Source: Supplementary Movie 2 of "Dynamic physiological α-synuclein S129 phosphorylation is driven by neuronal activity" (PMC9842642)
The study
The authors culture rat cortical neurons, change their activity with drugs, and ask whether activity is related to phosphorylation of the neuronal protein α-synuclein at serine 129. One of the drugs is picrotoxin (PTX), which blocks GABA-A receptors.

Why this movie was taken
It is the control recording, to be compared with a separate movie of PTX-treated neurons. Primary neurons from embryonic (E18) Sprague-Dawley rats were infected on day 5 in culture with an AAV carrying the red calcium sensor jRGECO1a (brighter when calcium rises). On day 18 they were treated for 2 h with the vehicle DMSO only, then filmed at 37 °C on a widefield fluorescence microscope. Single panel, red channel only. One frame every 250 ms for 2 min; the printed clock runs from 0 to 120 sec. Scale bar 100 µm. The identification as the control movie rests on the file caption and order; no treatment label is printed in the frames shown.

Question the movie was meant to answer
What calcium activity do neurons in the culture show without the drug, and how is its timing related from cell to cell?

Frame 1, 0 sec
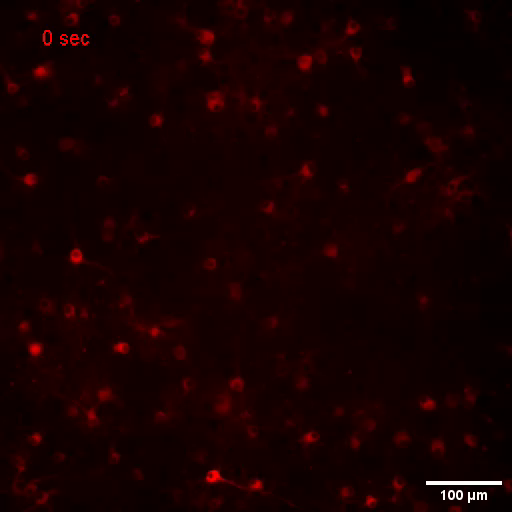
These are rat cortical neurons on day 18 in culture, old enough in such preparations to have formed a recurrent network in which glutamatergic cells excite one another and a minority of GABAergic interneurons restrain them through GABA-A receptors. When a neuron fires, calcium enters through voltage-gated channels, with synaptic NMDA receptors adding more. jRGECO1a binds that calcium and brightens, so each cell body reports a slowed, summed version of its spiking. DMSO should leave inhibition intact, so this recording asks how often the neurons fire on their own and whether they fire together. It provides the activity baseline for the α-synuclein comparison but does not show phosphorylation itself.

Dozens of sensor-expressing somata are scattered through the field, a few with visible proximal neurites. Many appear as rings around a dark centre, as expected if the sensor is largely kept out of the nucleus, and their compact outlines suggest largely intact cells. Most somata are dim to moderate and a few are much brighter, but a single frame cannot say who is active: viral expression, resting calcium and focus also set brightness. The network could be between events, with a few cells active; only changes within each cell over time will tell.

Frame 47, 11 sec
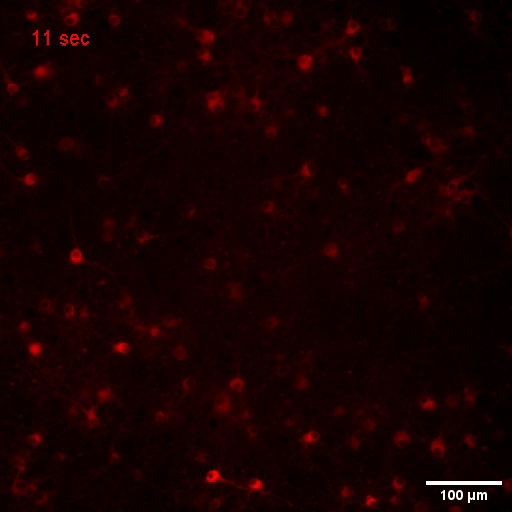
The network alternates between small shared calcium rises and bursts of single neurons. Around 2.5 and again around 7 sec, the crowded cluster near the right edge, a small neuron right of centre, an upper-middle neuron and cells at the lower-left corner brighten together and then fade over a few seconds. Cells that far apart rising within about a quarter of a second fits fast glutamatergic transmission in a recurrent circuit.

Between these rises, around 5.5 sec, a neuron in the lower-left cluster brightens by about 60% and another roughly 300 µm away, just right of centre, by about 40%, while the cluster stays flat. They start within about a quarter of a second of each other and lose half their extra calcium in 1 to 1.5 sec, as expected of a brief burst of spikes followed by extrusion and buffering. The pairing could be common input or coincidence. By 11 sec the ring-shaped cell near the left edge and the lower-left corner cells are rising again, so another shared event is starting. Many somata take no part, perhaps because GABA-A inhibition stops excitation from spreading, or because their excitatory input is weak.

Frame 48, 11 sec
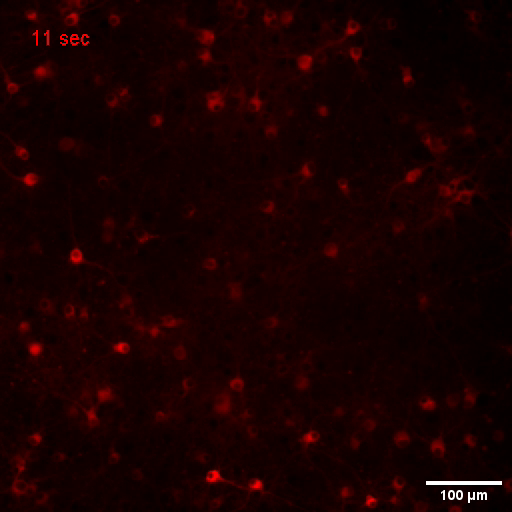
The third shared rise is now spreading through the network, and it is much larger than the two before it. The ring-shaped cell near the left edge, which began to brighten a quarter of a second earlier with the lower-left corner cells, has about doubled. The crowded cluster near the right edge, the small neuron right of centre, a spindle-shaped soma in the left half and the left-edge neuron just below the ring-shaped cell have each gained roughly 30 to 40% since the previous frame. The diffuse signal between somata rises by about a tenth, as expected if fine processes are filling with calcium too.

Many somata, including some of the brightest, barely change, so a shift in illumination or focus is a poor explanation. Cells hundreds of micrometres apart rising this quickly suggests recurrent glutamatergic transmission rather than slow diffusion. The ring-shaped cell and the corner cells are among the first to respond, but a quarter-second frame is far too long to say that they drive the others. Intact GABA-A inhibition may limit a shared event without preventing it.

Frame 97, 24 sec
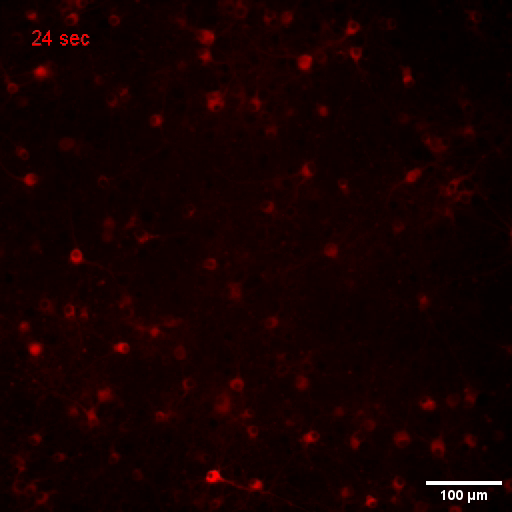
The third shared rise grows for another half second, recruiting more neurons, and then clears over several seconds before two smaller shared rises follow. The left-edge neuron climbs until about 13 sec, nearly doubling, and a few somata in the lower half of the culture join a quarter to three-quarters of a second after the cluster. These late members probably need more summed input to reach threshold, or fire for longer. The left-edge neuron has lost only about half of its extra calcium by 15.5 sec, while the ring-shaped cell just above it falls from its own peak sooner.

Around 16 and 20.5 sec the crowded cluster, the ring-shaped cell, the small neuron right of centre and the lower-left corner cells brighten together again, but the left-edge neuron scarcely joins. Around 20 sec a soma in the upper left brightens just before the second of these, so single cells also keep their own timing. The network therefore fires again within 4 to 5 sec of a large event. A smaller response could reflect synaptic depression, spike adaptation or inhibition, which this movie cannot separate.

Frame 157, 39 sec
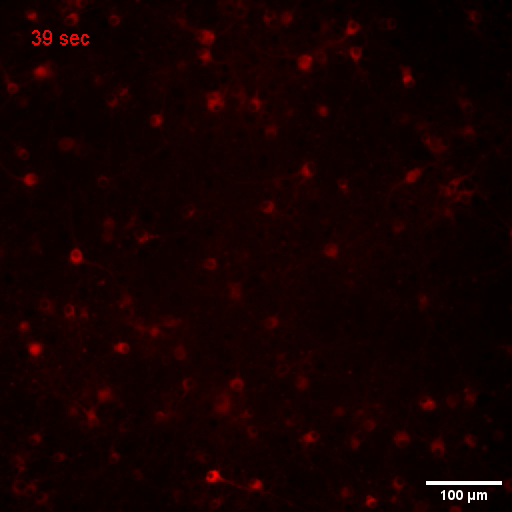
The network keeps producing partial shared rises, around 27, 31.5 and 36 sec, with single neurons firing in between. The crowded cluster, the small neuron right of centre, the upper-middle neuron and the lower-left corner cells brighten together each time. The rise at 31.5 sec is the largest of the three, and in it the ring-shaped cell near the left edge doubles. That steady repetition at 4 to 5 sec intervals, after a similar rhythm earlier, suggests a coupled subset that recovers and reaches threshold again within seconds.

Other cells fire off this beat. A small ring-shaped soma in the lower middle brightens around 29 sec and has dimmed by 31, and a soma near the lower-left edge rises from about 33 sec and then fades. The right-hand member of the neurite-linked pair near the bottom edge brightens repeatedly. Their independence shows that a shared event does not capture every active cell. Intact GABA-A inhibition could be keeping recruitment partial, but weak connectivity would look similar. The slow overall dimming probably includes some bleaching.

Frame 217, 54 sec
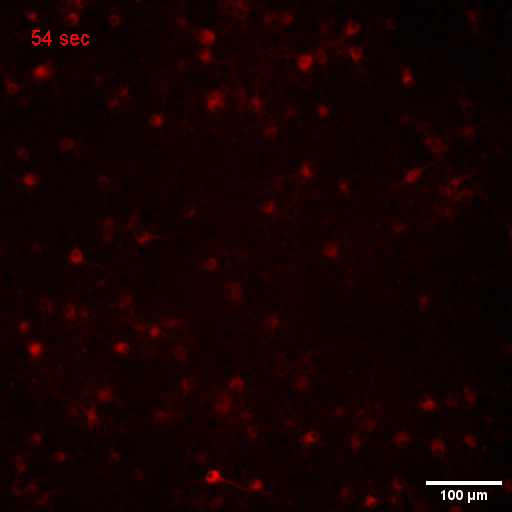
The shared rises continue through this stretch but become smaller, around 41, 43.5, 46 and 50 sec. The crowded cluster, the small neuron right of centre and the lower-left corner cells still brighten together, while the ring-shaped cell near the left edge gains only about 10 to 25% instead of doubling. Fewer spikes per cell or fewer active inputs would produce such weak events. Inhibition, synaptic depression or low excitatory drive could be responsible.

Single neurons stay active meanwhile. The ring-shaped neuron with two long processes in the left half rises and falls every few seconds, including just before 49 sec, and its processes have faded by 54. The right-hand member of the neurite-linked pair also keeps firing. By 54 sec a small soma near the lower-left edge has brightened with its short process, as has a ring-shaped cell near the top beside a steadily bright neighbour. Each probably fired a few spikes on its own input. After the weak event at 50 sec the cluster is almost flat for about 4 sec, so the network enters a real, short pause.

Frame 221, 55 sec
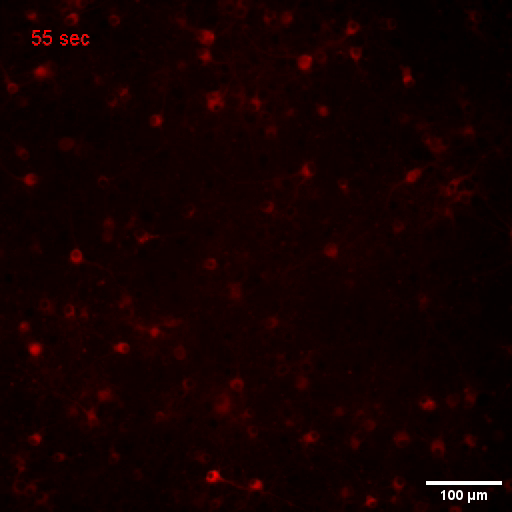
One neuron near the lower-left edge fires a brief burst on its own while calcium is still falling in cells that were active just before. Its dim, ring-shaped soma brightens within about a quarter of a second, climbs a little further by half a second, then stays raised to 55 sec. That fast rise and slower fall fit several closely spaced spikes opening voltage-gated channels, with clearance and jRGECO1a's release of calcium lagging behind.

The nearby small soma with a short process and the ring-shaped cell near the top, both raised at 54 sec, have dimmed, as has a ring-shaped soma near the centre of the culture. Their decline within a second supports reading those rises as brief firing, since bleaching would be slower and shared by all cells. Most neighbours hold steady, so this burst recruits no visible followers. Intact GABA-A inhibition could explain that, but one cell's output may simply be too weak to bring others to threshold.

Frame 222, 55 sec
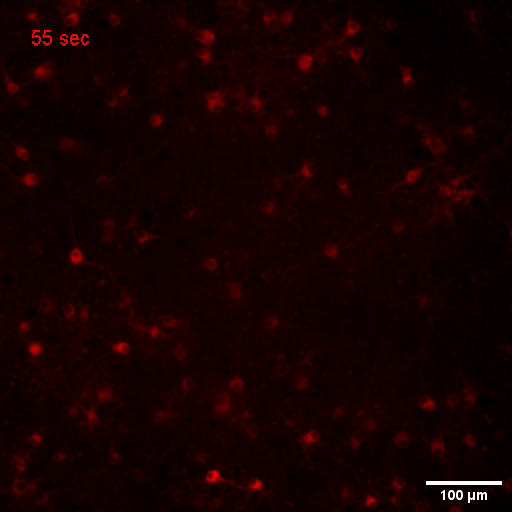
A large shared calcium rise, the thirteenth so far, now spreads across part of the network after the short pause. The ring-shaped cell near the left edge brightens by more than two-thirds within a quarter of a second and calcium fills its neurite, and the ring-shaped neuron in the left half brightens again with both long processes clearer. Hundreds of micrometres away, the small neuron right of centre, the crowded cluster near the right edge and cells at the lower-left corner rise in the same frame. The left-edge neuron just below the ring-shaped cell has only begun to brighten. Many other somata, including some of the brightest, hold steady, which argues against a focus or illumination shift.

These first responders are the same cells that led the rise at 11 sec, so a coupled subset is probably being re-recruited through fast glutamatergic synapses, with GABA-A inhibition perhaps keeping others below threshold. The pause before it may have let depressed synapses and adapted cells recover, which would explain why this event is larger than the four before it. The lower-left neuron that fired just beforehand is not a regular member, so its lead is probably coincidence.

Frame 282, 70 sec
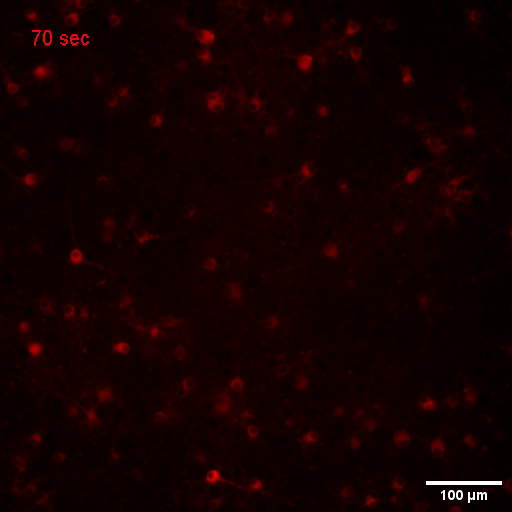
Calcium from the large rise drains over several seconds, and two further shared rises follow around 59.5 and 64 sec. The left-edge neuron keeps climbing until about 56 sec, is still near its peak at 57 and takes about 2.5 sec to lose half its extra calcium, whereas the cluster takes nearer 1.75. jRGECO1a's own half-decay measured in mouse cortex was about 0.4 sec (PMC4846379), so these slow falls probably reflect lingering spikes and calcium clearance as well as the sensor. The two later rises again recruit the cluster, the ring-shaped cell, the small neuron right of centre and the lower-left corner cells, with the left-edge neuron joining weakly.

Other neurons take separate turns. The upper of two touching dim somata in the left half brightens from just before 57 sec, and a ring-shaped neuron in the upper left does so around 62. A bright soma near the top flares around 62 and 67 sec, climbing for about a second each time, while a small ring-shaped soma in the lower middle fires from about 68. Between 66 and 71 sec the cluster is quiet, perhaps through inhibition, spike adaptation or synaptic depression.

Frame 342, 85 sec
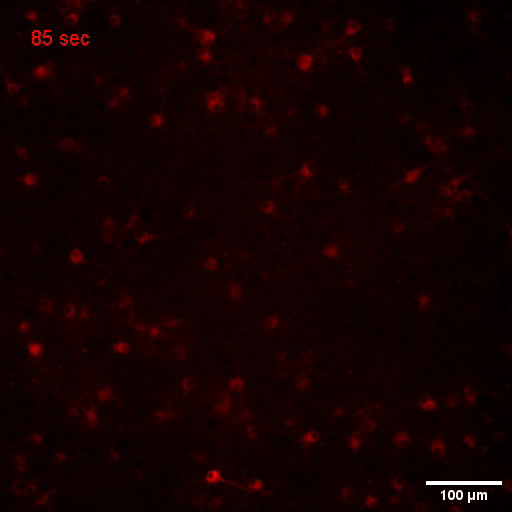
Two large shared calcium rises pass through the network, around 72 and 78 sec. In both, the ring-shaped cell near the left edge nearly doubles and fills its neurite, the crowded cluster near the right edge, the small neuron right of centre and the lower-left corner cells rise with it, and the diffuse neurite signal increases. The left-edge neuron rises strongly too, but reaches its peak about half a second later than the ring-shaped cell. That repeated order suggests an easily excited core and neighbours that need more summed or longer input.

The rises now come 6 to 8 sec apart instead of 4 to 5, and are larger than those of the 40s, as expected if synapses and cells have longer to recover. Between them, cells fire separately: a small soma in the lower-left cluster brightens around 75 sec and has mostly faded by 77. By 85 sec the lower-middle soma that was raised at 70 has cleared its calcium, while a soma near the lower right has just brightened. Some somata change little throughout, so sharing remains partial, perhaps limited by GABA-A inhibition.

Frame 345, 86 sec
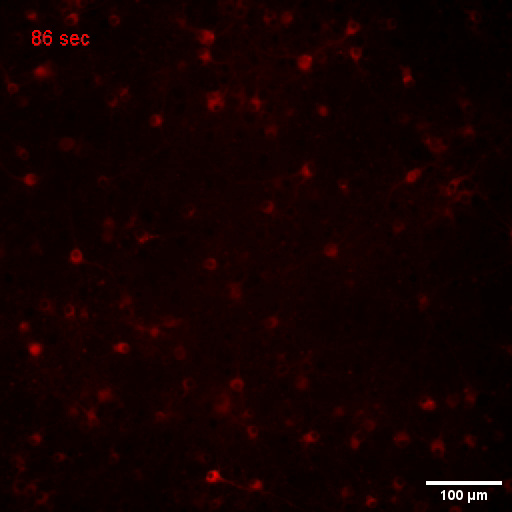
Two neurons fire brief bursts a fraction of a second apart while the shared core stays quiet. A small ring-shaped soma in the lower middle brightens by nearly a third within about half a second, and a soma near the lower-left edge, nearly 300 µm away, follows about half a second after it started. Both stay raised at 86 sec. That fits a few closely spaced spikes opening voltage-gated channels, with calcium clearance and the sensor's release of calcium both slower than entry. The lower-middle cell is the one that was raised at 70 sec and had cleared by 85, so it recovered and fired again.

Elsewhere, calcium is falling in a soma to the right of centre and in another ring-shaped cell in the lower left half, probably the tail of earlier firing. Neighbours within tens of micrometres do not follow, and the crowded cluster stays low. These cells' output therefore seems too weak to recruit others visibly, whether because inhibition vetoes it or because their synapses contribute only small inputs.

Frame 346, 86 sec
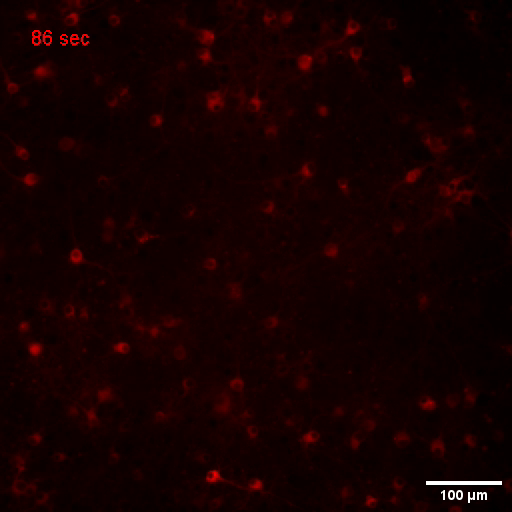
The eighteenth shared calcium rise now starts, about 8 sec after the last. The ring-shaped cell near the left edge jumps by about three-quarters within a quarter of a second, together with the neurite leaving it, and a small soma farther up that edge rises by about a quarter. Hundreds of micrometres away, the crowded cluster near the right edge, the small neuron right of centre, the upper-middle neuron and cells at the lower-left corner also gain calcium in the same frame.

The left-edge neuron has gained only about a tenth so far, as at the start of the 55 sec event, when it reached its peak later than these cells. Its slow start therefore does not mean that it is sitting out. The cluster has taken part every time, which strengthens the idea of a recurring, glutamate-coupled core around which slower members join when their summed input beats inhibition and their own recent spiking. Many somata hold steady, arguing against a focus shift. The two bursts just beforehand cannot be called the trigger, since the cell near the lower-left edge has fired without regard to shared events throughout.

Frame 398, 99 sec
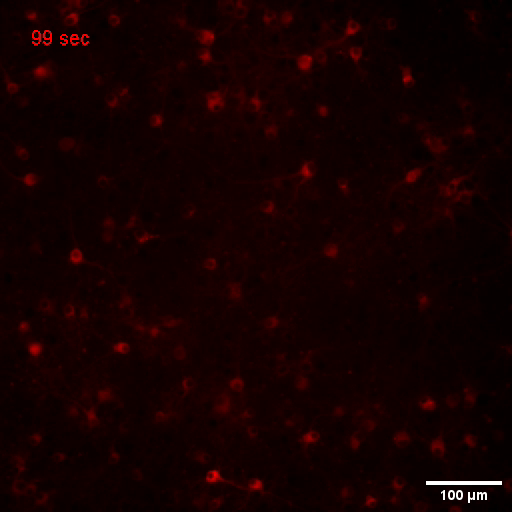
The shared rise at 86 sec goes on to recruit the left-edge neuron, and a further one, the nineteenth, follows around 92 sec. The left-edge neuron climbs to about 70% above its starting level by 87 sec, three-quarters of a second after the ring-shaped cell above it. Each then loses half of its extra calcium in 1.5 to 2 sec. Around 92 sec the ring-shaped cell rises by about 70% again, and the crowded cluster, the small neuron right of centre, the upper-middle neuron and the lower-left corner cells rise with it, so this is a wide event and not a local one. The left-edge neuron joins it only weakly.

A neuron just right of centre follows its own schedule. It fires brief bursts around 90 and 95 sec, each filling its long process, and a third burst has just begun at 99, each lasting a few seconds before calcium clears. The lower-middle burster and the cluster are dim by then. Shared events and private firing thus run side by side, with inhibition and each cell's recovery perhaps limiting how far they merge.

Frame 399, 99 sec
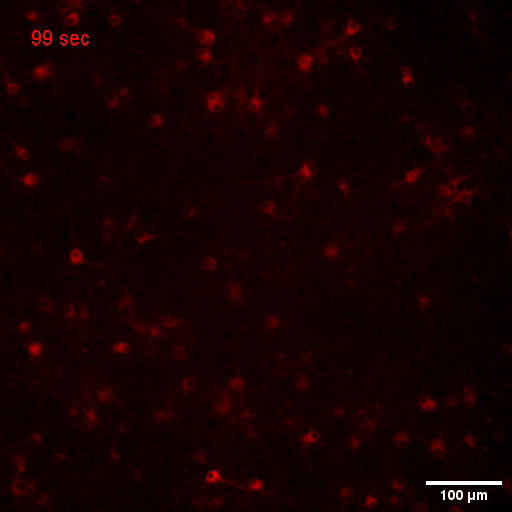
The twentieth shared calcium rise begins, about 7 sec after the one at 92 sec. The ring-shaped cell near the left edge brightens clearly and calcium fills its neurite, while the left-edge neuron below it has made a smaller start. The small soma farther up that edge and the ring-shaped neuron with two long processes join them. Hundreds of micrometres away, the crowded right-hand cluster, the small neuron right of centre, the upper-middle neuron and cells at the lower-left corner gain calcium too.

The same core has risen every time, which fits a glutamate-coupled subset with slower, more variable members around it. The neuron just right of centre began its own burst a quarter of a second earlier, so it gains little now. It also fired alone at 90 and 95 sec, so its small lead is probably coincidence. Many somata do not change, so focus is a poor explanation. Since 72 sec the shared rises have come every 6 to 8 sec, slower than the 4 to 5 sec spacing common in the first 50 sec, perhaps because each larger event leaves more adaptation or synaptic depression to recover from.

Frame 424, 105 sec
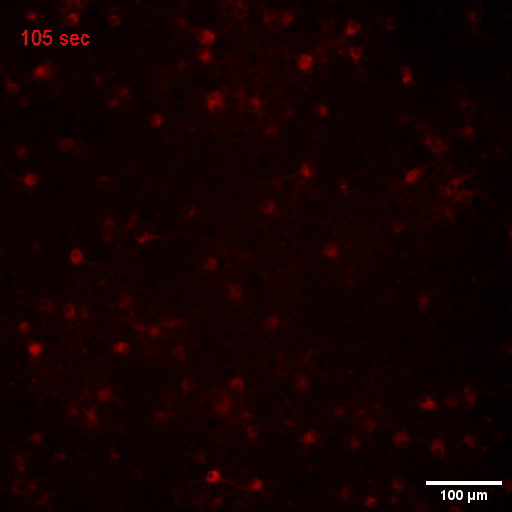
The shared rise at 99 sec subsides and the network then spends about four quiet seconds without another event. The left-edge neuron peaks about half a second after the ring-shaped cell above it, at roughly 50% above its starting level, before both drain. Around half of the ring-shaped cell's extra calcium has gone by about 102 sec, and it is a dim ring again at 105. The small soma farther up that edge and the crowded right-hand cluster dim too, and the long processes of the ring-shaped neuron fade. That smooth fall fits firing that stopped soon after the rise, followed by buffering, extrusion and slow release of calcium from jRGECO1a.

The neuron just right of centre has also cleared the calcium from its burst at 99 sec, back to the level it held between earlier bursts, so its activity is a series of short bursts and not one long discharge. Bleaching would lower all cells slowly and does not explain these returns to a repeated baseline. The pause probably reflects inhibition together with spike adaptation or synaptic depression, which this movie cannot separate.

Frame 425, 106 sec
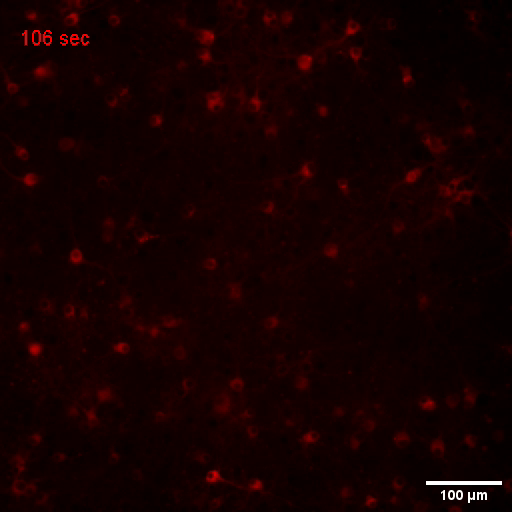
The twenty-first shared calcium rise begins about 7 sec after the last, so the pause matched the network's current spacing. The ring-shaped cell near the left edge gains calcium again with its neurite, as does the small soma farther up that edge, while the left-edge neuron makes a smaller start. Far across the culture, the small neuron right of centre, the crowded right-hand cluster and the lower-left corner cells rise too. Fine processes around the cluster become clearer, as does the upward process of the upper-middle neuron, probably as spikes and synaptic input bring calcium into dendrites.

The cluster has joined every shared event, so any spike adaptation or synaptic depression in this subset must recover enough within seconds to allow another round. The last two gaps are close to 7 sec, which suggests that recovery sets a loose pace, without the strict regularity of a clock. Many somata hold steady, so recruitment remains partial, consistent with GABA-A inhibition limiting spread, though sparse connectivity could do the same.

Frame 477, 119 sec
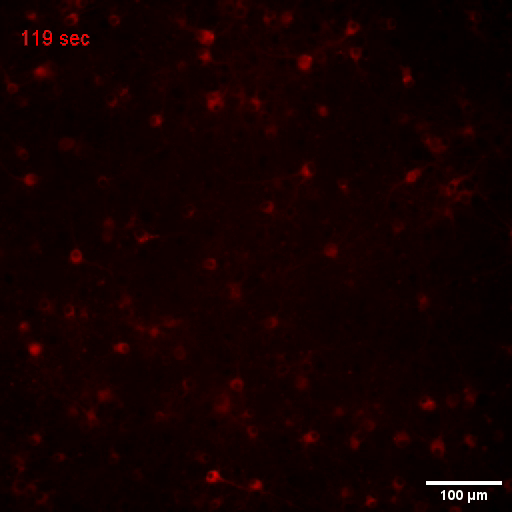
The network produces its twenty-second shared calcium rise around 112 sec, about 6 sec after the last, with neurons firing outside it on either side. Around 109 sec a bright upper-left soma and the neuron just right of centre rise together, nearly 400 µm apart, while the crowded right-hand cluster goes on falling. At 112 sec the cluster, the ring-shaped cell near the left edge, the small neuron right of centre, the upper-middle neuron with its upward process and the diffuse neurites brighten together, and the left-edge neuron follows.

Around 114.5 sec the neuron just right of centre fires again, and the bright soma near the top flares within about a quarter of a second of it, while the cluster is fading. These cells probably receive input partly separate from the core, and the coincidences between them could be chance or a second, smaller coupling. By 119 sec they, the cluster and the ring-shaped cell have largely cleared their extra calcium.

With vehicle alone, then, the culture shows mixed timing: independent bursts plus partial synchrony that has recurred from the first seconds. Inhibition probably limits recruitment, but this recording cannot test that.

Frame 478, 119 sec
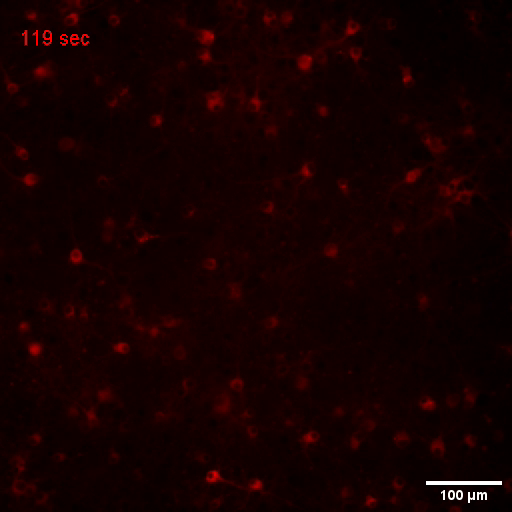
The twenty-third shared calcium rise begins, about 7 sec after the one at 112 sec. The ring-shaped cell near the left edge jumps by about 70% and the small soma farther up that edge by about 20%, as does the upper-middle neuron with its upward process. Hundreds of micrometres away, the crowded right-hand cluster and its fine processes, the small neuron right of centre and the lower-left corner cells rise too. The left-edge neuron has gained about a sixth and has usually reached its peak later than these cells. Many other somata hold steady, which argues against a focus shift.

The cluster has joined all the shared events, consistent with a recurrent glutamatergic subset that recovers within seconds, while other members vary in strength. The last four gaps lie between 6 and 7.25 sec, compared with about 4 to 5 sec in much of the first half. That slower, steadier pace may be set by recovery from adaptation or synaptic depression. Recruitment stays partial, as intact GABA-A inhibition would predict, though sparse connectivity remains possible.

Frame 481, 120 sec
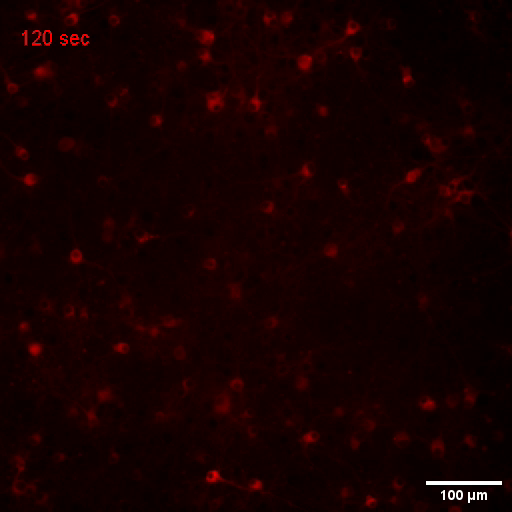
The last shared calcium rise peaks and just begins to turn over as the recording stops, less than a second after it began, so its clearance is not captured. The left-edge neuron gains a little more in the first quarter-second and then starts to fall, as does the ring-shaped cell above it, which is back near its level of the previous note. Calcium is still raised in the crowded right-hand cluster and has risen further in the upper-middle neuron, whose upward process is slightly clearer, and in the lower-left corner cells. Such staggered peaks probably reflect firing that lasts longer in some cells than in others, with jRGECO1a holding calcium longer than the spikes last.

The spindle-shaped neuron in the left half joins modestly, while another left-half neuron's right-hand process fades as earlier calcium clears.

The vehicle culture therefore ends as it has behaved throughout, with partial synchrony every few seconds over independent single-cell firing. Whether GABA-A inhibition sets the limit on recruitment needs the PTX recording.

